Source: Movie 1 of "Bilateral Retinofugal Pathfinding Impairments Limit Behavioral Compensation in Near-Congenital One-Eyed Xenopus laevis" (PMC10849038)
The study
The authors operate on one side of frog embryos to produce tadpoles that develop with a single eye, rear them to late larval stages, then trace the nerve fibres from the remaining eye into the brain and measure eye movements that follow a moving striped pattern.

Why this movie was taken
It is a representative recording of the surgical method, extirpation of the left optic vesicle (the embryonic precursor of the eye). The animal is a wild-type embryo at developmental stages 26-28, anaesthetised with 0.02% benzocaine in 1x MMR saline at 22°C. The tools are 0.125 mm tungsten needles. The view is through a stereo microscope with a colour camera, in one panel; there is no fluorescent marker, and the colours are those of the tissue itself. It was recorded at 30 frames per second; playback speed is not stated, and many frames in the file are repeats. No clock or scale bar is visible in the first and last frames.

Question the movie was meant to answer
How is the operation on the optic vesicle carried out, and what happens to the embryo's tissue at the operated site?

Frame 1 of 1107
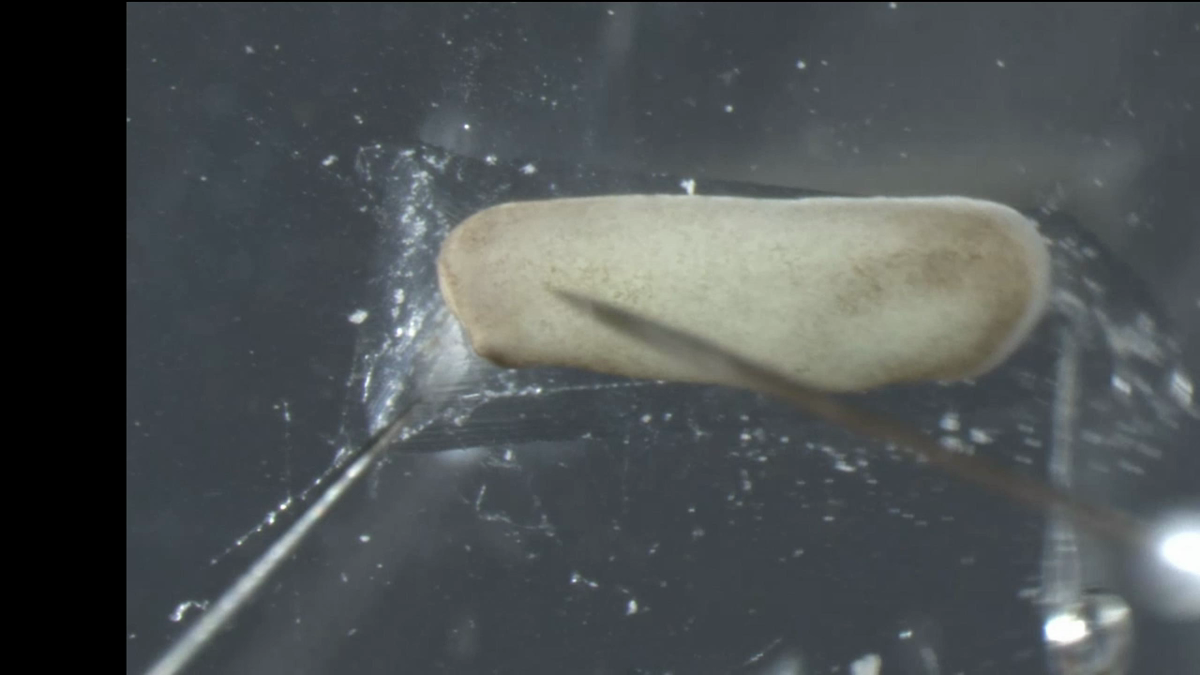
The system is a tailbud-stage *Xenopus* embryo whose eyes are still optic vesicles: paired neuroepithelial outpocketings of the forebrain beneath a thin, two-layered epidermis. At these stages each vesicle normally contacts the overlying ectoderm, helps it form a lens, and then folds into a cup of neural retina and pigment epithelium. Retinal ganglion cells later send axons through the optic chiasm, mostly to the opposite side of the brain. Removing the left vesicle before those axons grow out takes away one eye's input from the start, so the later work can ask how the brain wires up and uses a single eye. This recording tests the first step: whether the vesicle can be taken out, and how the surrounding tissue responds.

The embryo is still intact, its epidermis smooth and unbroken, with no extruded cells or yolk. The tapered end with a small darker bump, probably the cement gland, appears to be the head, which would put the back along the upper edge and the left flank toward us. The brownish tint is most likely maternal melanin in the skin, not retinal pigment. Benzocaine should suppress the early twitch reflexes. The nearer needle is out of focus over the flank, so it probably has not yet pierced the skin.

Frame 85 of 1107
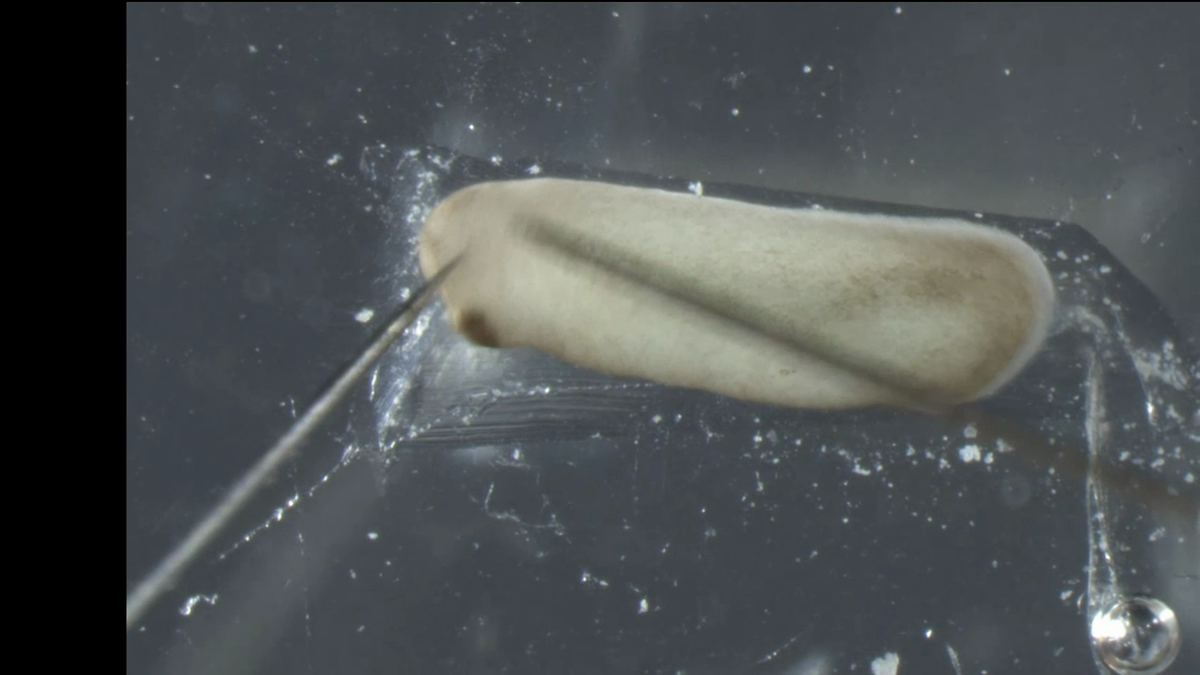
The embryo is being turned and held by the needles, and its tissue yields as one piece without breaking. The head swings dorsally, falls back and swings again while the trunk tilts with it. These shifts track the needles and reverse, so they look like passive displacement, not twitches, as expected under benzocaine.

Rolling exposes the dark knob under the head much more clearly. This strengthens its identification as the cement gland, a ventral, mucus-secreting ectodermal organ whose tall cells carry dense apical pigment. With the head and belly fixed that way, the exposed flank is the left one, the side to be operated on.

The trunk keeps its outline when pushed, probably because the tightly joined epidermis, notochord and somites share the load. The needles now converge on the side of the head, near where the optic vesicle should lie, but no gap in the skin or escaping cells are visible, so the epidermal barrier still appears closed.

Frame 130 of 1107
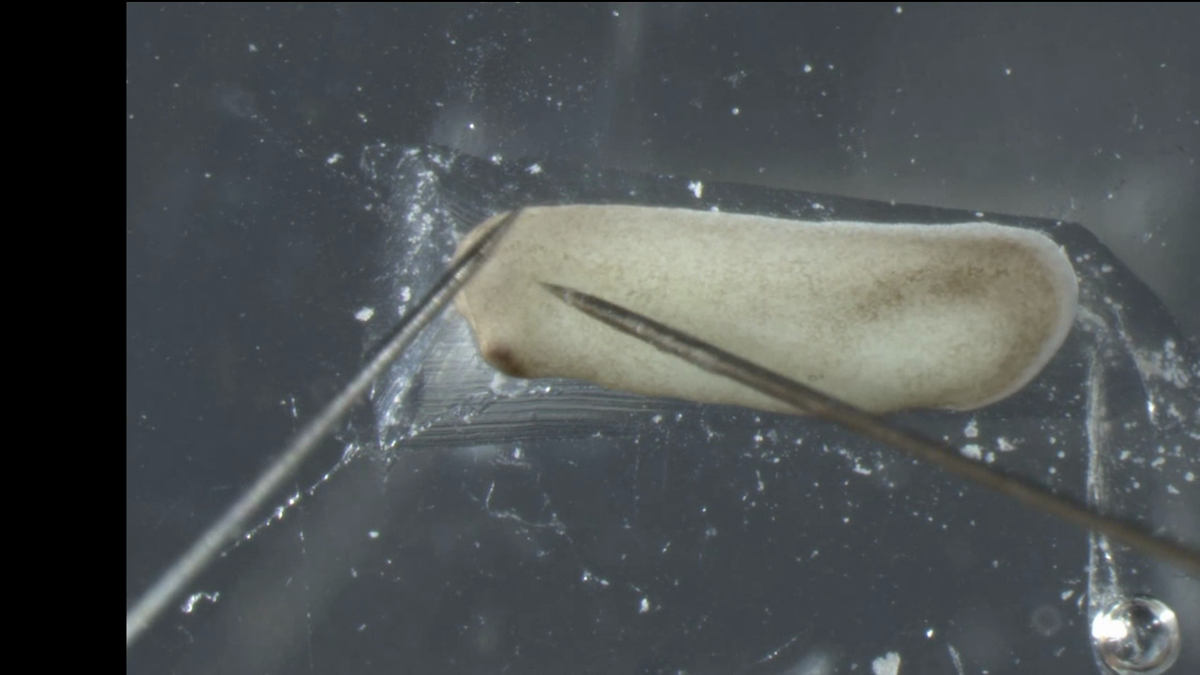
The embryo is still being positioned and its skin appears intact. It rolls about its long axis: the cement gland turns partly under the head, comes back into view, then turns under again as the left flank settles facing up. The gland and trunk move together and reverse with the needles, so this still looks like passive rotation with no sign of a twitch.

The head now has a flatter, more angular front between the needle across its upper edge and the cement gland. Part of this is the new viewing angle, but the needle may also be pressing on soft tissue. At this stage the head is mostly thin epidermis over neuroepithelium and loose mesenchyme, without cartilage, so it should deform more easily than the trunk.

The second needle's tip sharpens over the side of the head, probably just behind the optic vesicle. No gap, loose cells or leaking yolk-filled tissue appears, so it may be touching the skin but has not visibly opened it.

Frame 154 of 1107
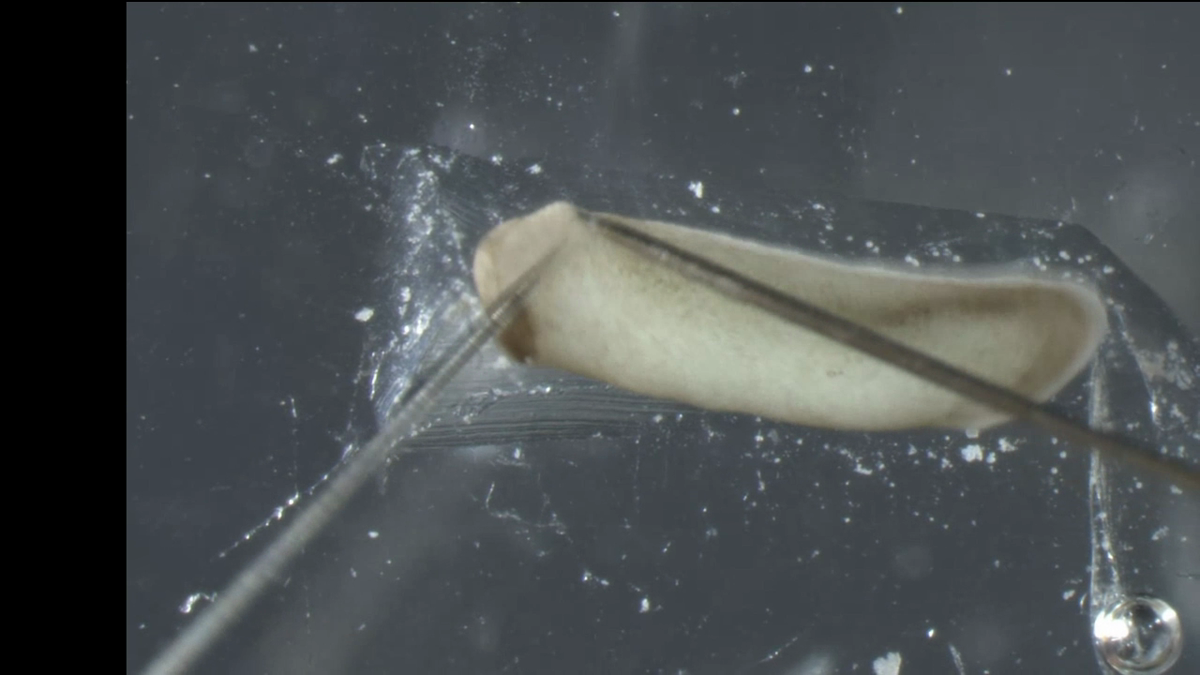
The embryo's head skin now appears to be caught by a needle, the first sign that the surgeon has a grip on it. The two tips met on the side of the head behind and above the cement gland, and the tissue there barely moved. The rear needle then moved toward the back, and the head rose into a small peak at its tip while the embryo rolled and bowed. A tip sliding over the surface should not lift such a peak, so it has probably hooked or pierced the epidermis. The epidermal cells are joined edge to edge, so a local pull would be carried into the whole body, turning more of the pale, probably yolk-rich belly into view.

Before this, the front of the head rounded up as the other needle left its upper edge, supporting the earlier idea that pressure had flattened it and suggesting elastic recoil. No open wound or escaping cells are visible, though the needles hide the contact point.

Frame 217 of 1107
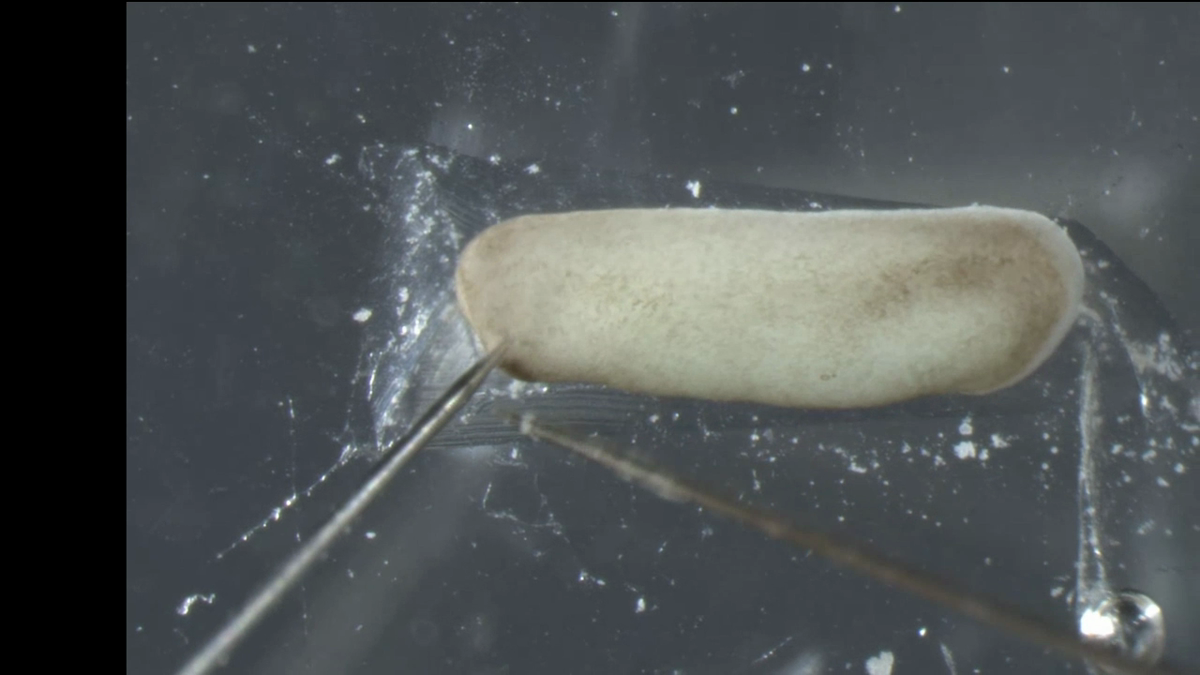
The embryo's head springs back once the rear needle lets go. The peak is gone as soon as the tip leaves it, and the skin there looks smooth, with no tear or escaping cells. This weakens my earlier reading that the epidermis had been hooked or pierced; a needle pressing or lifting the soft head fits better. The quick recovery suggests elastic deformation of a closed epithelium over pliable neuroepithelium and mesenchyme.

The trunk also loses its bow and its back straightens, probably from both release of the load and a change of tilt, since the stiff notochord resists lasting bending. The embryo then lies almost still, even with the tips beside the cement gland, consistent with anaesthesia. At the end it shifts forward and the gland turns largely beneath the head while the rear needle withdraws, presenting the left flank more squarely. Removal of the optic vesicle does not yet appear to have begun.

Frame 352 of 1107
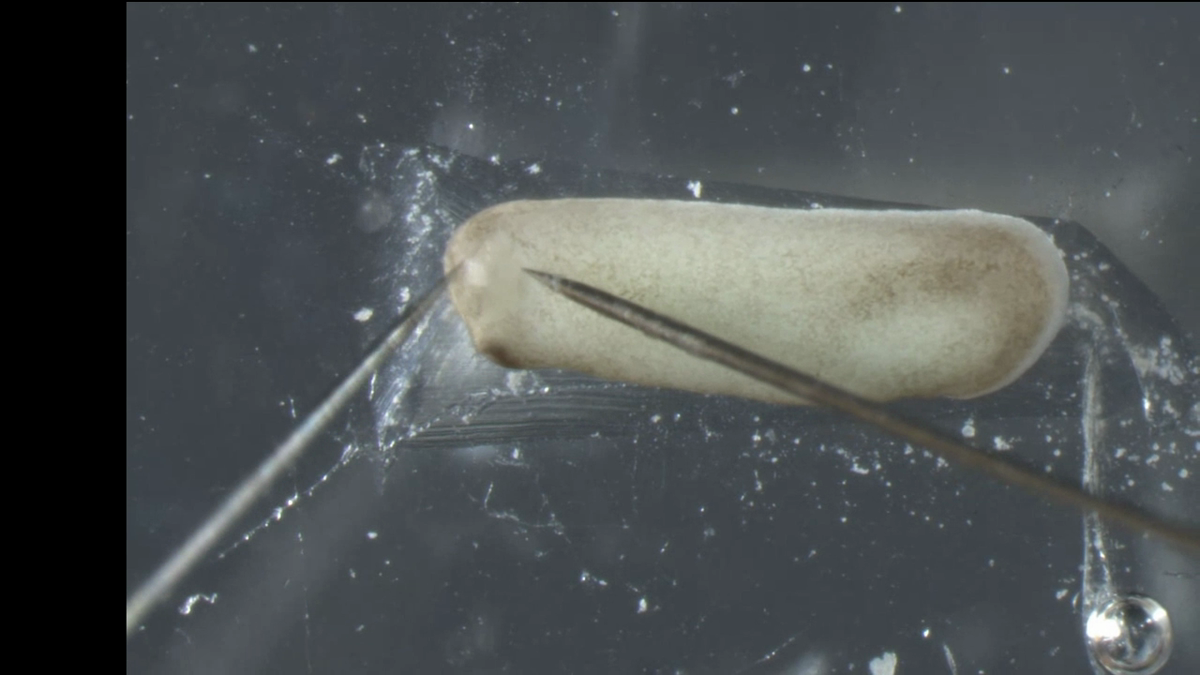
The embryo's epidermis is torn open over the left optic vesicle, the first convincing breach. An early pull by the two tips on the side of the head leaves only a crescent-shaped dent that fades once they part, so the skin is then probably still recoiling elastically. The tips then meet again on the upper side of the head, well above the cement gland, and the rear needle lifts a bright, stretched strand of skin off the head in one quick stroke, about 10.4 s into the file. When it lets go, a fine line and a pale zone in front of it mark the skin there. Unlike the dent, they persist with the needles away, as expected of a cut edge.

Maternal pigment is concentrated in the outer epidermal cells, so its local loss suggests the skin has been slit and is being peeled from paler tissue, probably inner ectoderm or the neuroepithelium of the vesicle. By the end, the tips work lower on the pale zone, and a bright fold gathers at the front needle, probably the loosened skin being pushed forward. The vesicle has not visibly come out, and no cells or yolk spill. The trunk shows no visible flexion, consistent with effective anaesthesia.

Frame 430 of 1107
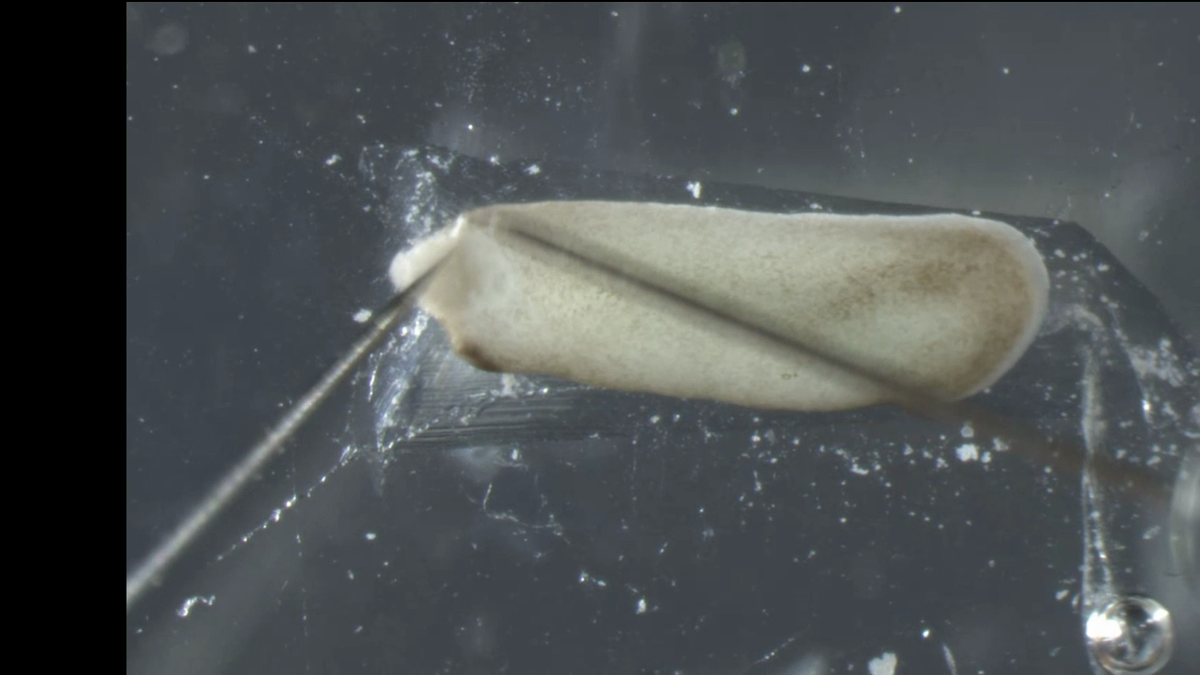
The embryo's head skin is now clearly open, and a sheet or lump of tissue is being drawn out of the wound, strengthening the earlier reading of a breach. The needle tips work along the lower edge of the pale patch, which widens. The front needle draws bright white tissue over the front of the head, lets it fall back, and then draws it out farther. By the end it projects well beyond the head over that needle, leaving a tan zone at its base and a paler crescent toward the trunk.

The white tissue is probably a flap of epidermis folded forward to show its underside, since the inner ectodermal layer carries much less pigment than the outer one. It could instead be part of the optic vesicle, whose neuroepithelium is also pale and holds together as a sheet. The exposed area may be vesicle or head mesenchyme, so removal cannot yet be confirmed.

The head front is pulled into an angular shape, whereas the trunk stays straight and the cement gland remains attached. No cloud of loose cells or yolk escapes, suggesting that the damage is local.

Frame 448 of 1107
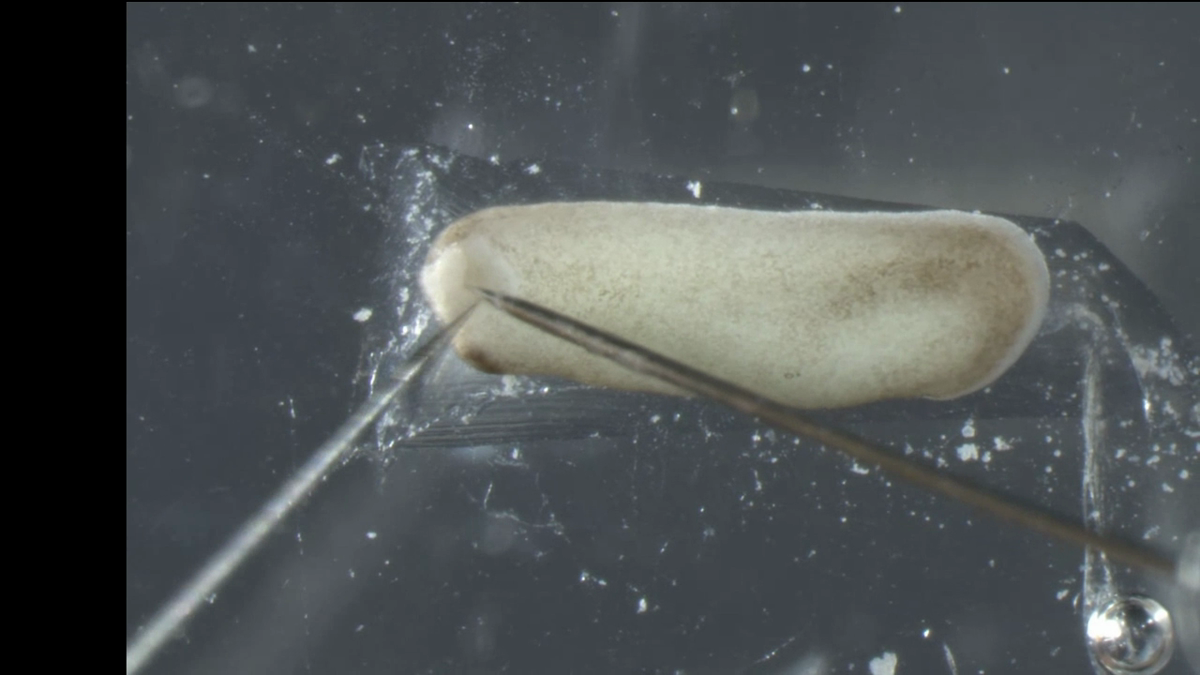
The embryo's displaced tissue is still attached: the white lobe that projected ahead of the head draws back and settles as a broad bulge over its front. The front needle lets go and touches the lobe again several times, once with the tissue tapered toward its tip, but nothing comes away. Each release leaves the lobe shorter and rounder, and the angular head recovers its curve. This fits elastic recoil of a cohesive sheet hinged at the front, since wound closure by crawling cells would probably be slower and would start at the wound edges.

The wound itself stays open as a smooth, pale area behind the bulge, with a sharp border against the pigmented skin. That favours a forward-folded epidermal flap with the optic vesicle probably exposed behind it, although the bulge could still include vesicle. Both needle tips end at the wound's lower rear edge, perhaps to free more skin or the vesicle's margin. Removal is not yet visible, and the trunk stays still.

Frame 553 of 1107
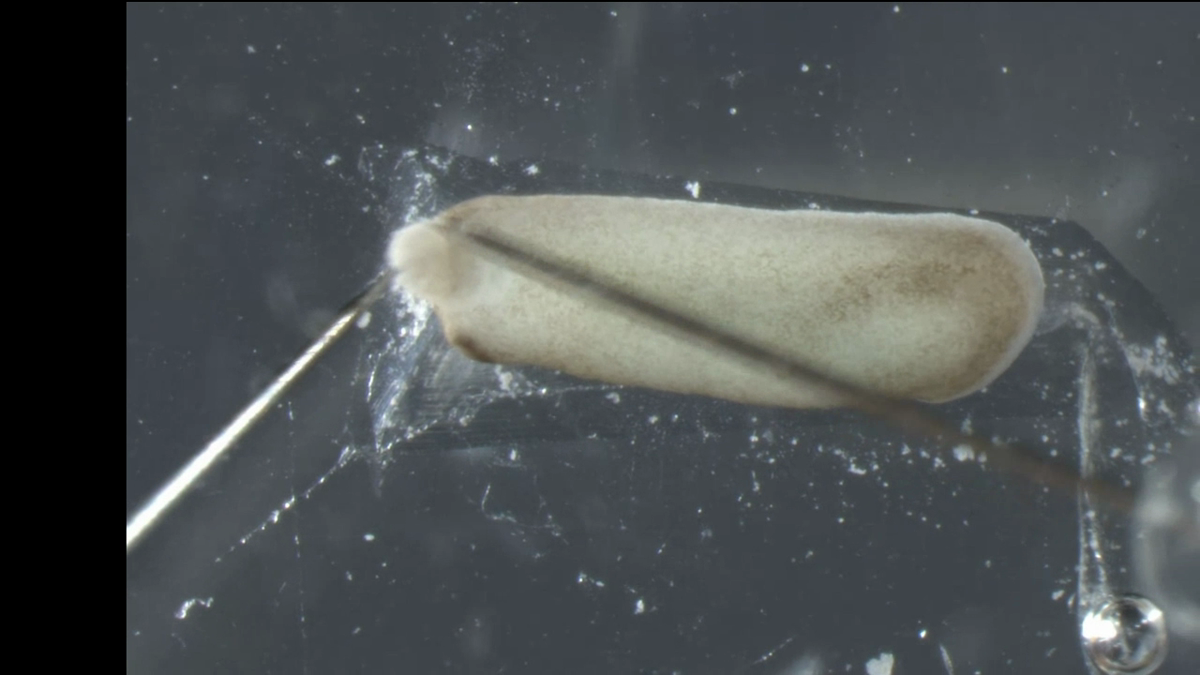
The embryo's pale tissue is being drawn farther out of the head, and more of it is now involved. The front needle repeatedly pulls the lobe forward, and it recoils between pulls, so it is still elastic and attached. Midway, a small bright white tag appears at the lobe's lower edge, just above the cement gland, and it stays there through the later pulls. It may be a torn edge of epidermis or part of the vesicle.

By the end, the lobe is a thick, rounded knob ahead of the head, set off from the cement gland by a notch but still broadly joined to it. That bulk is less like a simple skin flap and makes it more likely that optic vesicle neuroepithelium is included, although a folded flap could look similar. The rear needle, now over the upper side of the head, may be steadying it or freeing the lobe's dorsal attachment.

The embryo tilts as a unit with the pull, without visible flexion, and no cell cloud escapes. Removal is still not confirmed.

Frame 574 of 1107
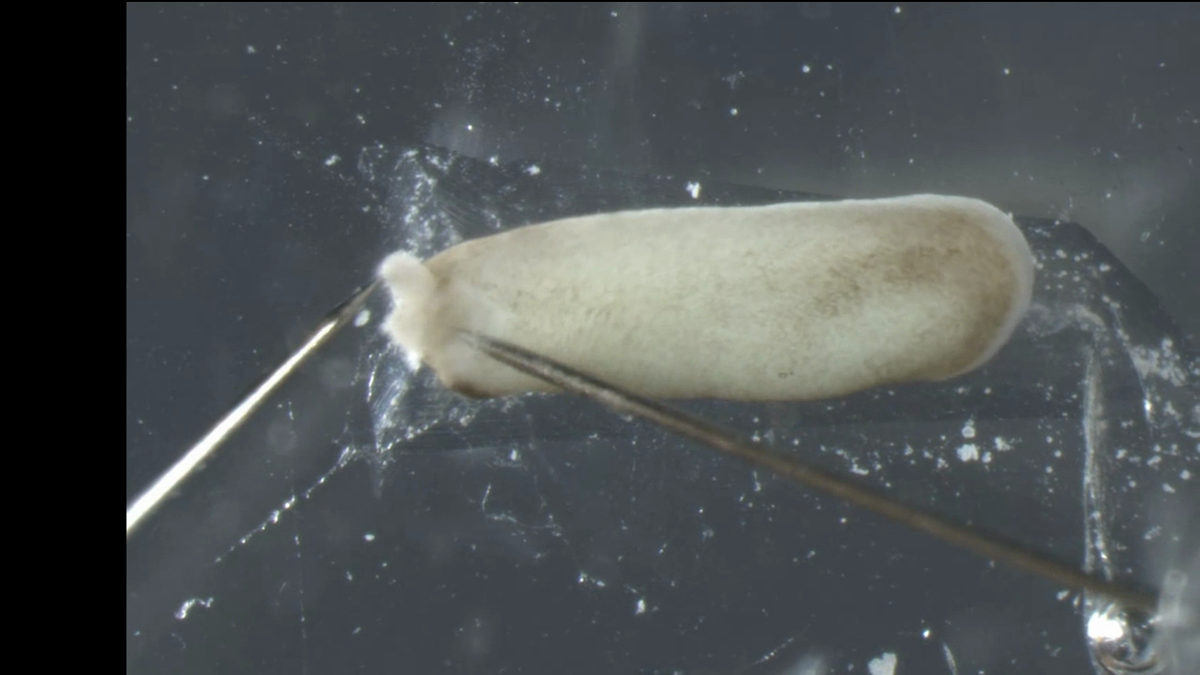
The embryo's displaced tissue is being stretched between two opposing holds and has still not come free. The front needle keeps the pale lobe in place while the rear needle backs off the upper head, then moves down to the wound's lower rear edge, near the cement gland. The head swings ventrally with it. The lobe changes from a rounded knob to a small white knob at the front needle, with an uneven pale margin running down toward the gland. Such spreading fits a soft epithelial sheet, epidermal flap with or without vesicle neuroepithelium, although the embryo's tilt also alters its outline.

The attachment outlasts a pull strong enough to swing the whole head, so the tissue is still held firmly at its base, probably by uncut epidermis and basement membrane. The flank's pigment speckles smear along the direction of travel during the push, which is motion blur and gives no sign of skin wrinkling. The trunk tilts and bows slightly in step with the needle, so this looks passive rather than a twitch. Vesicle removal remains unconfirmed.

